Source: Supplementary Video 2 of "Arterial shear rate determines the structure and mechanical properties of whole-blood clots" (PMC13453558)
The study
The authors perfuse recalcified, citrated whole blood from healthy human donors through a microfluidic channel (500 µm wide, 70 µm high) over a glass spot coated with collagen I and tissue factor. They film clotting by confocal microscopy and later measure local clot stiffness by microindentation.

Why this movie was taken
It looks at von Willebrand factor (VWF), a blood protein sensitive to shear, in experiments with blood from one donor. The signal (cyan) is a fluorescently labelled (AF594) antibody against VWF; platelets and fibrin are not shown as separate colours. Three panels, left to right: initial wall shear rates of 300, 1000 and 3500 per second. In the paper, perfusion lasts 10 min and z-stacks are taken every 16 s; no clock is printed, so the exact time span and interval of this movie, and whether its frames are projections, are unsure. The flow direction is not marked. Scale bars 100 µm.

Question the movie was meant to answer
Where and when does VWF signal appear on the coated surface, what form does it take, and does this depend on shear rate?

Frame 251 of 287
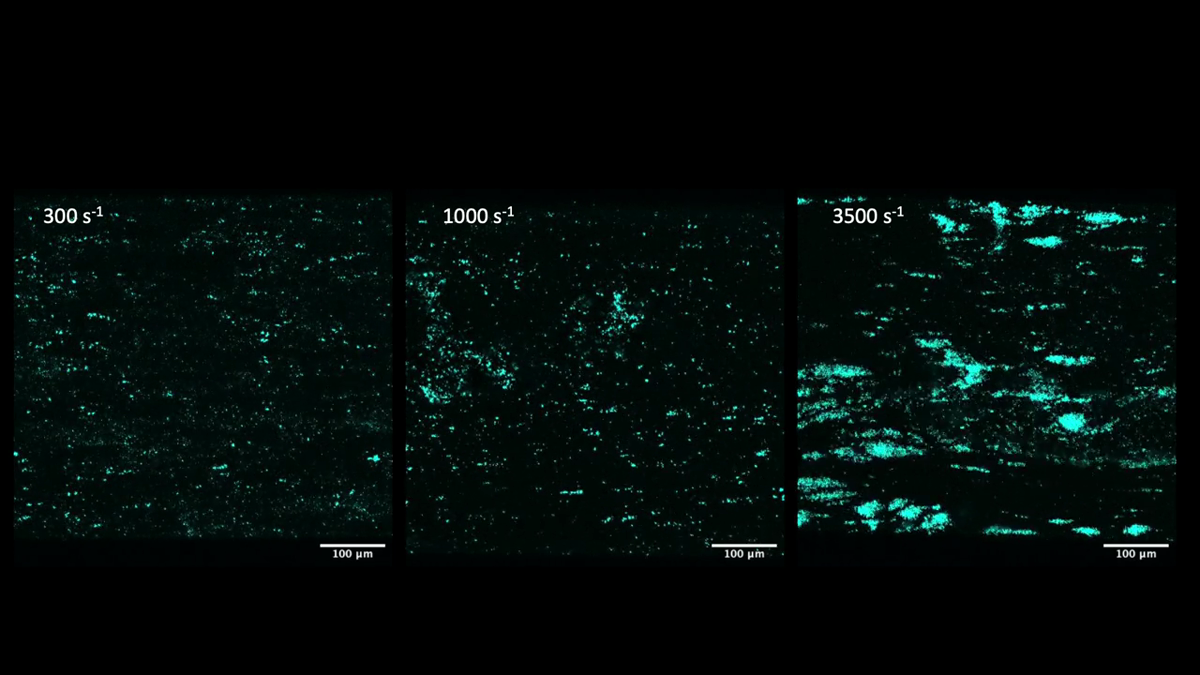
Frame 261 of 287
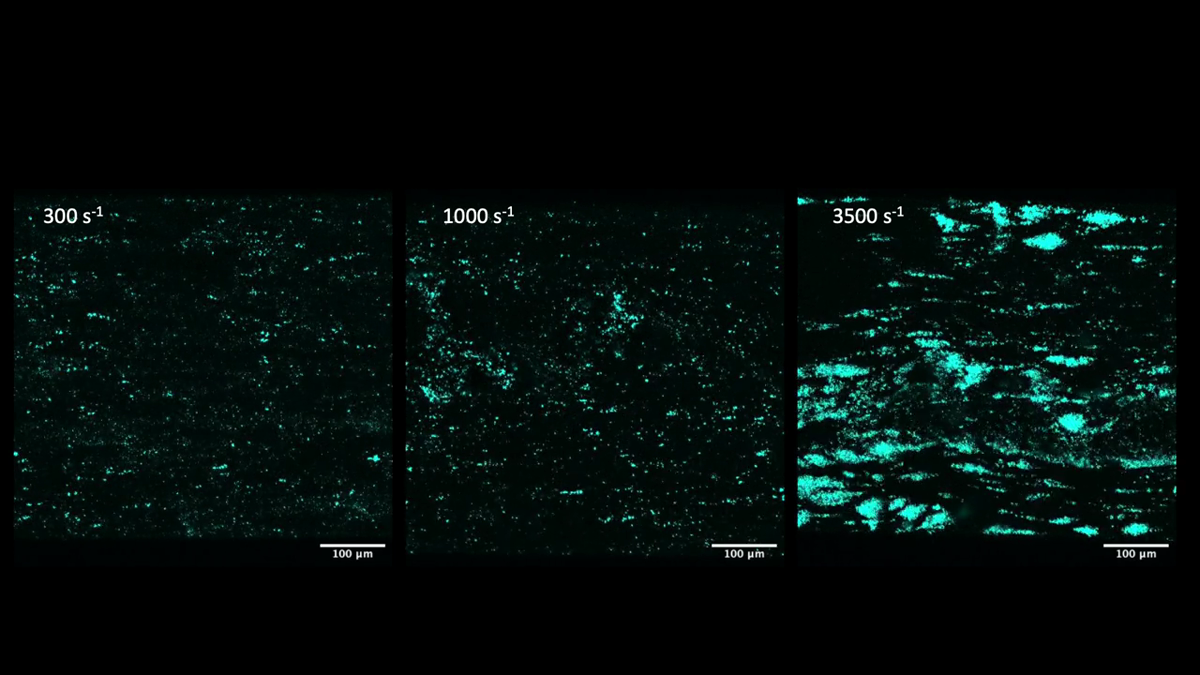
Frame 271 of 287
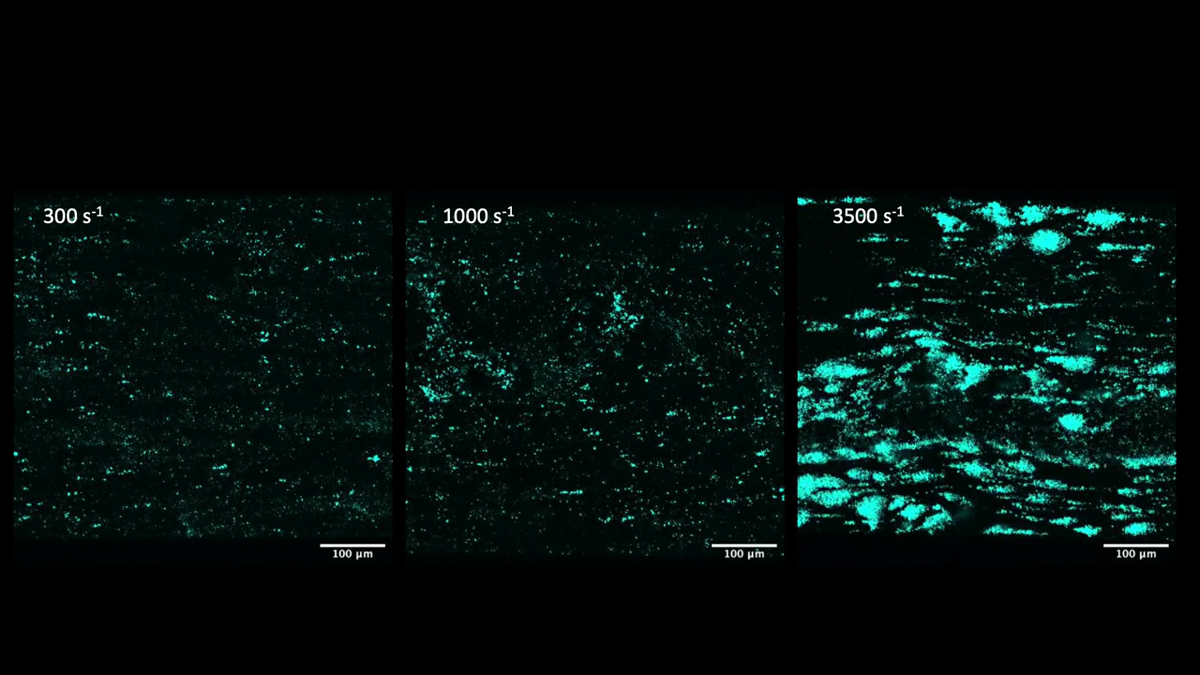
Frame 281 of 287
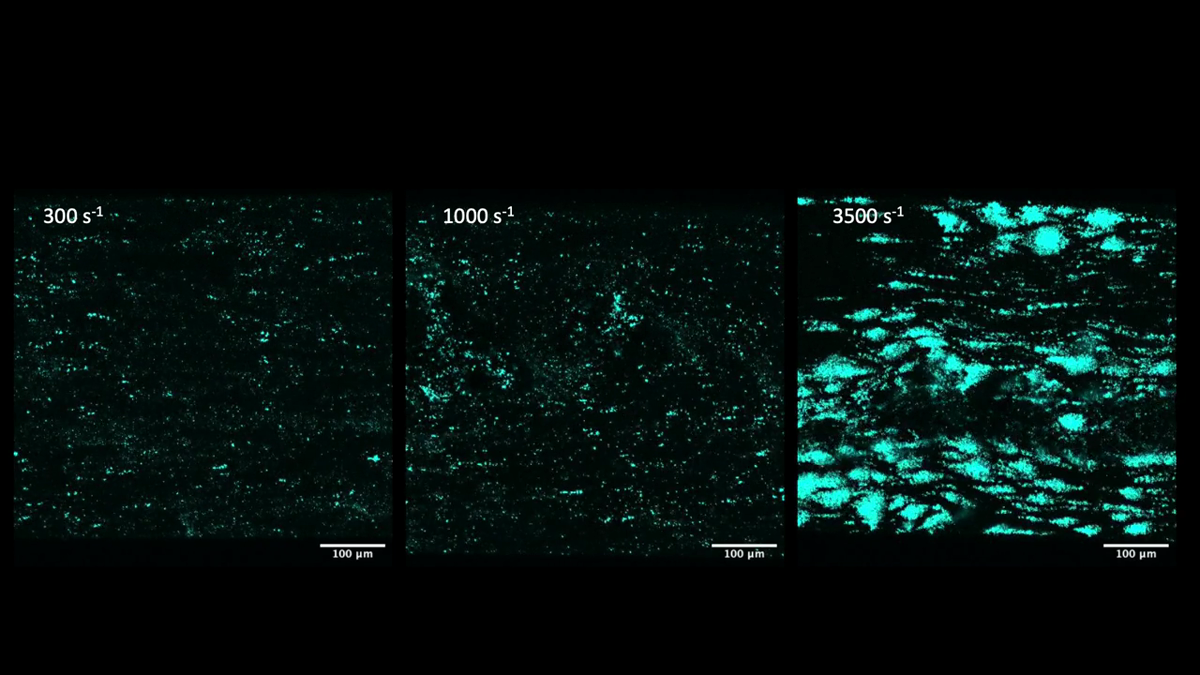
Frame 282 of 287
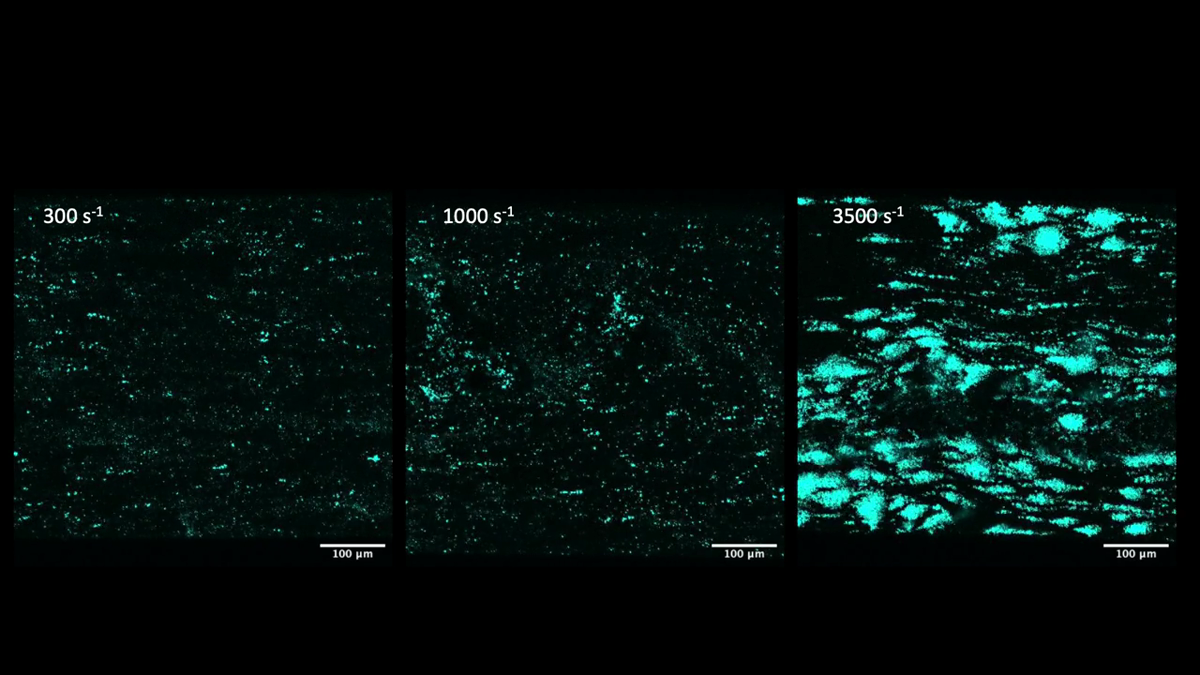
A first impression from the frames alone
VWF rows bow apart around a dark zone, as if recording diverted streamlines. Early rows share one axis. Later rows arch over the junction on one side, curve on the other side of the dark zone, and fan obliquely at its left end. Deposition then concentrates in the flanking lanes. Tethered VWF aligns with local flow, so row angle could act as a built-in map of how a growing clot redirects blood. Faster flow in narrowed lanes could in turn promote more capture. The geometry is seen; the diverting body and the feedback are inference.

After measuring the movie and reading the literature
Tilted VWF rows beside a dark clot zone
In one clot formed at very high shear, patches of von Willebrand factor signal on one side of a dark zone lean about 10 degrees off the channel axis (11 of 12 patches at one time point); bent blood flow is a likely cause, but no flow was measured and a parting of rows around the zone was not shown.

At 3500/s, VWF signal gathers in elongated patches along the channel. The claim is that later rows bow apart around a dark zone and so record flow diverted by the clot. The decisive tests, flow velocity, clot height, and collagen before perfusion in the same field, cannot be run on this movie, and only one field from one donor exists.

What holds is narrower. On the flank below the zone, 12 of 14 patches at frame 266 and 7 of 8 at frame 281 slope downward to the right; at a higher threshold, 11 of 12 and 14 of 15 do. At the highest threshold, or at frame 256, the count is too small to be significant. The regional tilt is -8 to -11 degrees, against about -2 at the wall. Upper-left patches slope the other way (at frame 281, 3 of 4), but they are few. Filling does move to the flanks: the lower lane rises from 7% to 45% cover while the core declines.

Several measurements oppose the full claim. A test for parting and rejoining around the dark zone was matched by 16-29% of other centres. A one-ended fan grows from 8 to 22 degrees, but 3-13% of placements do as well. Upper-right rows were oblique by frame 236, and the lower lane was tilted as it first filled, so early rows did not all share one axis. The lane flattens downstream instead of curving back. The core also lost signal it already had, which suits masking or washout as well as a solid obstacle.

Bent flow is still the likeliest cause of the tilt, at about 55%. In Video 5, at 1000/s, platelet rows near one visible clump show all four expected signs, yet 6-12% of random centres score as high at frames 100 and 140, and the pattern is incomplete at frame 70. Haze enters the dark zone at frames 246-256, near reported fibrin onset if images are 32 s apart, which is inferred.

The source paper states that VWF strands follow flow, that tall clots likely amplify shear, and that red-cell streams pass between aggregates. Its Fig. 3A shows this field without remark on curvature; Fig. 3C shows VWF with platelets, so these rows are VWF-rich aggregates. Its flow model is a uniform narrowing. Alignment, wrapping round posts and feedback are known, orientation has been modelled, and flow round real thrombi computed. What remains new is one measured off-axis tilt. Faster capture in narrowed lanes is untested.

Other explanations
1. Growth and merging along irregular collagen or earlier oblique deposits, about 30%. For: lower and upper-right tilts predate the dark zone; tilt of this size is met in about 1 in 10 boxes. Against: many separate lower-flank patches share a sign and the upper-left changes with time. Collagen not imaged.
2. For the dark zone: masking by fibrin or red cells, antibody exclusion, scattering or focus, about 45%; compatible with bent flow. For: signal halves while lanes brighten. Against: the blob at its end barely dims.
3. For the dark zone: washout of unstable aggregates, about 25%; the paper reports it in 6 of 16 clots at 3500/s. Against: fading is gradual.
4. For the dark zone: a VWF-free solid clot body that diverts flow, about 30%. Not directly seen.
5. Rows pushed sideways: not supported; row-region block shifts <=0.4 px per image, junction <=0.5 px.
6. Drift or saturation: drift <=0.1 px; saturation widens late patches, merges neighbours and makes patch counts threshold-dependent, but does not by itself give a shared sign.

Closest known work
PMC6863762 (opened, passages) is nearest: review stating VWF fibres align along flow, wrap round posts and stretch with shear, and that feedback gives uneven growth. Differs: no row angles in a growing clot.
PMC11341749 (opened, passages): model of VWF length and orientation in flow, with stenosis streamlines. Differs: theory, fixed geometry.
PMC4682839 (opened, passages): flow computed around confocal-reconstructed thrombi. Differs: not read from VWF; coagulation absent.
PMC13453558 (source, opened): flow-aligned VWF, amplified shear.
Left as new: only a measured, time-ordered off-axis tilt of VWF-rich deposits beside a dark zone in one clot.

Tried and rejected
Streak angles of newly covered area per epoch: often 1-7 streaks per region, too scattered to settle change over time. Block-angle spread at 300 and 1000/s: sparse dots, sd 20-26 deg, unusable as a null. Four-quadrant score on the main movie: not above chance; on Video 5: 5-17% of centres as high across frames and box sizes. Fan score: 3-13%. Patch sign tests lose significance at frame 256 and at threshold 140. Eight... searches in all were limited to openly licensed titles and abstracts; six were run, none naming VWF rows as a flow map.

